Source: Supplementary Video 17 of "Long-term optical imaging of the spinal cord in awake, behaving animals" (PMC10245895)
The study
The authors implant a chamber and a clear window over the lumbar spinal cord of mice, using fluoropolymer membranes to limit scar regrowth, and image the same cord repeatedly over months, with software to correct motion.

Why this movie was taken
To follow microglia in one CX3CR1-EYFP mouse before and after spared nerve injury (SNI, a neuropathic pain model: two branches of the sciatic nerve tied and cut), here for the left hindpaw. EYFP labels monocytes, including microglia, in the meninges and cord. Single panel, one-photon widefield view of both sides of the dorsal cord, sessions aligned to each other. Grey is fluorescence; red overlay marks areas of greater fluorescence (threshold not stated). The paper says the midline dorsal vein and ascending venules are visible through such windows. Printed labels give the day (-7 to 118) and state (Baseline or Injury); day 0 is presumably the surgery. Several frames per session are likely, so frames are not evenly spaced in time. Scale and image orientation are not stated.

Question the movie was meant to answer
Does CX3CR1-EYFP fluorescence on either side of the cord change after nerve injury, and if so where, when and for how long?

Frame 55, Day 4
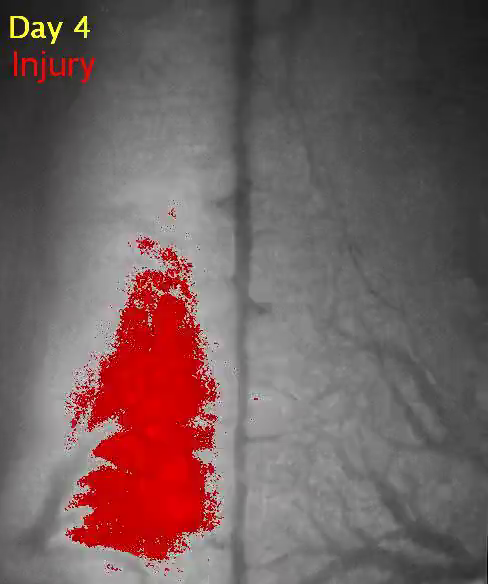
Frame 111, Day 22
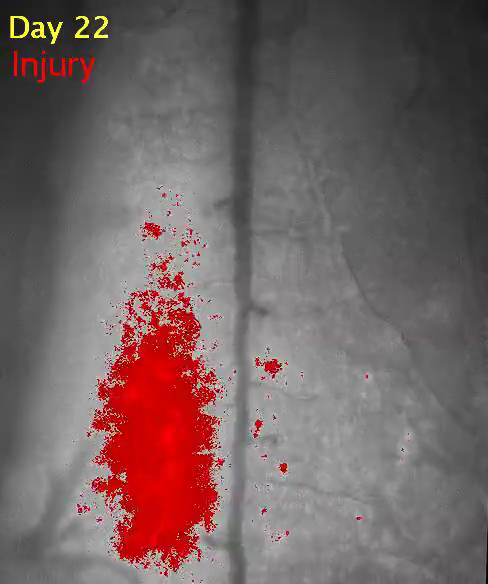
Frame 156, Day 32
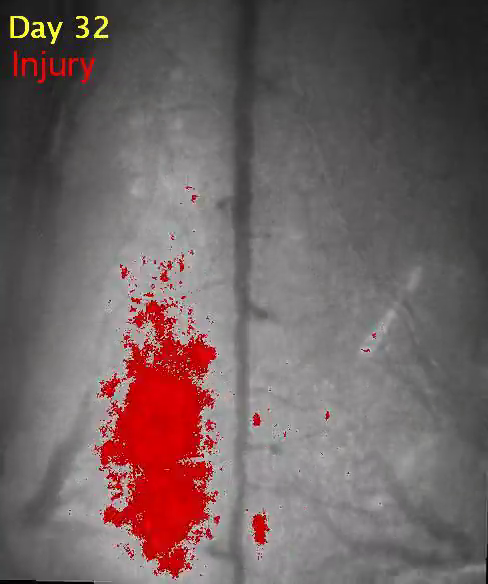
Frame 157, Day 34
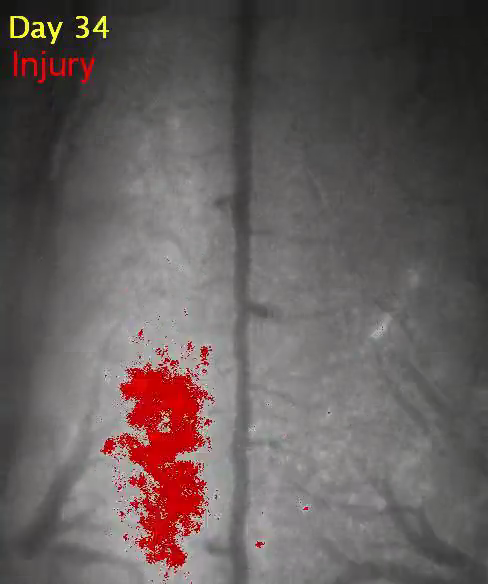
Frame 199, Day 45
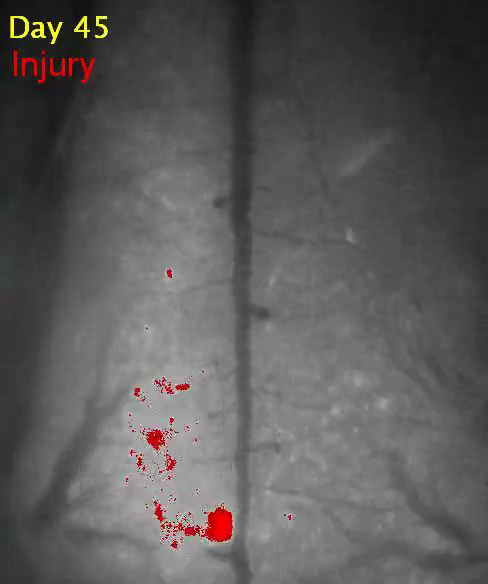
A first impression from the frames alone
One-sided territory is still present at Day 118, with no recorded end. The same off-midline strip recurs from Day 4 to Day 118, despite weak sessions on Days 45, 63-65, 94, 103, 111 and 114. In other work microglial division after nerve injury ends within about a week. Inference: surplus cells survive for months, reporter expression stays high, or continuing afferent or neuroma input maintains the response. The extent is too variable to show whether its strength fades.

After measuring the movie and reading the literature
Nerve-injury glow in spinal cord lasts four months
In one mouse, the spinal cord on the side of a cut leg nerve stayed brighter with microglia-reporter fluorescence in all 65 sessions from day 4 to day 118, fading over the first six weeks and then roughly holding, as the source paper already states and plots.

What cannot be tested comes first. The movie has no cell counts, no EYFP per cell, no sham and no block of nerve input, so why the signal lasts is unknown. It is one mouse.

The observation holds. From Day 4 to Day 118 the left cord carries more red than the right in 65 of 65 sessions, and almost none before injury. The strip keeps its place: 16,218 pixels are red in more than half of these sessions, none on the right. The left-right brightness index beats the highest baseline session in 65 of 65, including 12 of 12 on Days 106-118.

Two of the first reader's details need correcting. Red area is a poor ruler: from Day 43 it follows the summed brightness of both sides (rho 0.96), not their difference (rho -0.01), so most weak sessions are dim sessions. And fading can be judged: the index falls from 0.163 on Days 3-8 to 0.097 on Days 43-54 (rho -0.91 over Days 4-43), then slips slightly to 0.079.

Several measurements weaken the late part. A rostral control band also became more asymmetric, 0.069 to 0.109. Subtracting it leaves a value above the baseline maximum in 53 of 65 sessions but only 8 of 12 at the end, and four sessions lie below the baseline mean. The right cord's caudal-to-rostral brightness rose about as much as the left's. The strip stands out from its lateral flank in 64 of 65 sessions on the left and 24 of 65 on the right, but darkening of the left edge may add to that. I therefore put a real late excess at about 0.8 and the early rise at 0.95.

The source paper already reports it. Its text states a persistent difference between sides over four months and cites this movie. Fig. 6h-i plot this mouse with the same peak, decline and plateau; Fig. 6j adds three SNI and two sham traces to about Day 50. Extended Data Figs 3 and 8 and the supplement add no late injury data, and the two other movies opened are unrelated.

Late microgliosis after this injury is also in print: in rats Iba-1 staining is wider and stronger at 20 weeks than at 2, and in mice microglial changes are present at 5 months. Surviving cells, reporter level and continuing nerve input remain untested guesses. Nothing biological is left as new.

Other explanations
1) Changing illumination, tilt or window clarity makes the late asymmetry: about 0.15 as sole late cause, likely a contributor. For: rostral asymmetry rose, rostral-corrected excess overlaps baseline in 4 of 12 final sessions, left edge darkens. Against: abrupt onset within days of injury, fixed strip, raw index above baseline 65 of 65, flat shams to about Day 45. The rostral band may itself be biologically affected, so the correction may be too harsh (inference). 2) Threshold artefact: below 0.05 for the persistence; it does explain most weak sessions. 3) Meningeal monocytes or one-sided window reaction: about 0.05. For: reporter labels meningeal monocytes and widefield does not resolve depth. Against: timing and side match the injury. 4) Surviving surplus cells, high EYFP per cell, or continuing nerve or neuroma input: all open, none tested by the movie.

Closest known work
Nearest: PMC10245895 (source, opened): same mouse, same persistence and curve. Nothing is left as new except the finding that weak sessions track overall brightness, which is technical. Nearest outside paper: PMC3928087 (opened, passages): rat SNI, Iba-1 raised in L5 at 2 weeks and L2-L6, stronger, at 20 weeks; differs in species, endpoint histology, contralateral not quantified, and growth rather than fading. PMC8837774 (opened, passages): mouse SNI, microglial gene changes at 5 months, ApoE raised in Iba1 cells at day 14 and 5 months; bilateral injury, no side comparison. PMC4813213 (opened, passages): rat SNI, proliferation peaks Day 2, Iba1 protein Day 7, raised mRNA to Day 21. PMC4931235 (opened, passages): mouse spinal nerve transection; states responses dwindle after a week but stay raised. PMC7962265 (opened, passages): rat sciatic transection, Iba-1 higher ipsilaterally; abstract gives 12-week scaffold follow-up.

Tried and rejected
Threshold artefact as cause of persistence: rejected, raw index above baseline maximum in 65 of 65 sessions. Repeated frames: one near-identical pair among 443. Index with red pixels capped at 160: dropped because the cap hides the excess; it gave late values overlapping baseline. Weak sessions as biological relapse: not supported as main cause. Illumination as the sole cause: not fully rejected late, since the rostral-corrected test passes in 8 of 12 final sessions. Other movies as controls: not usable.

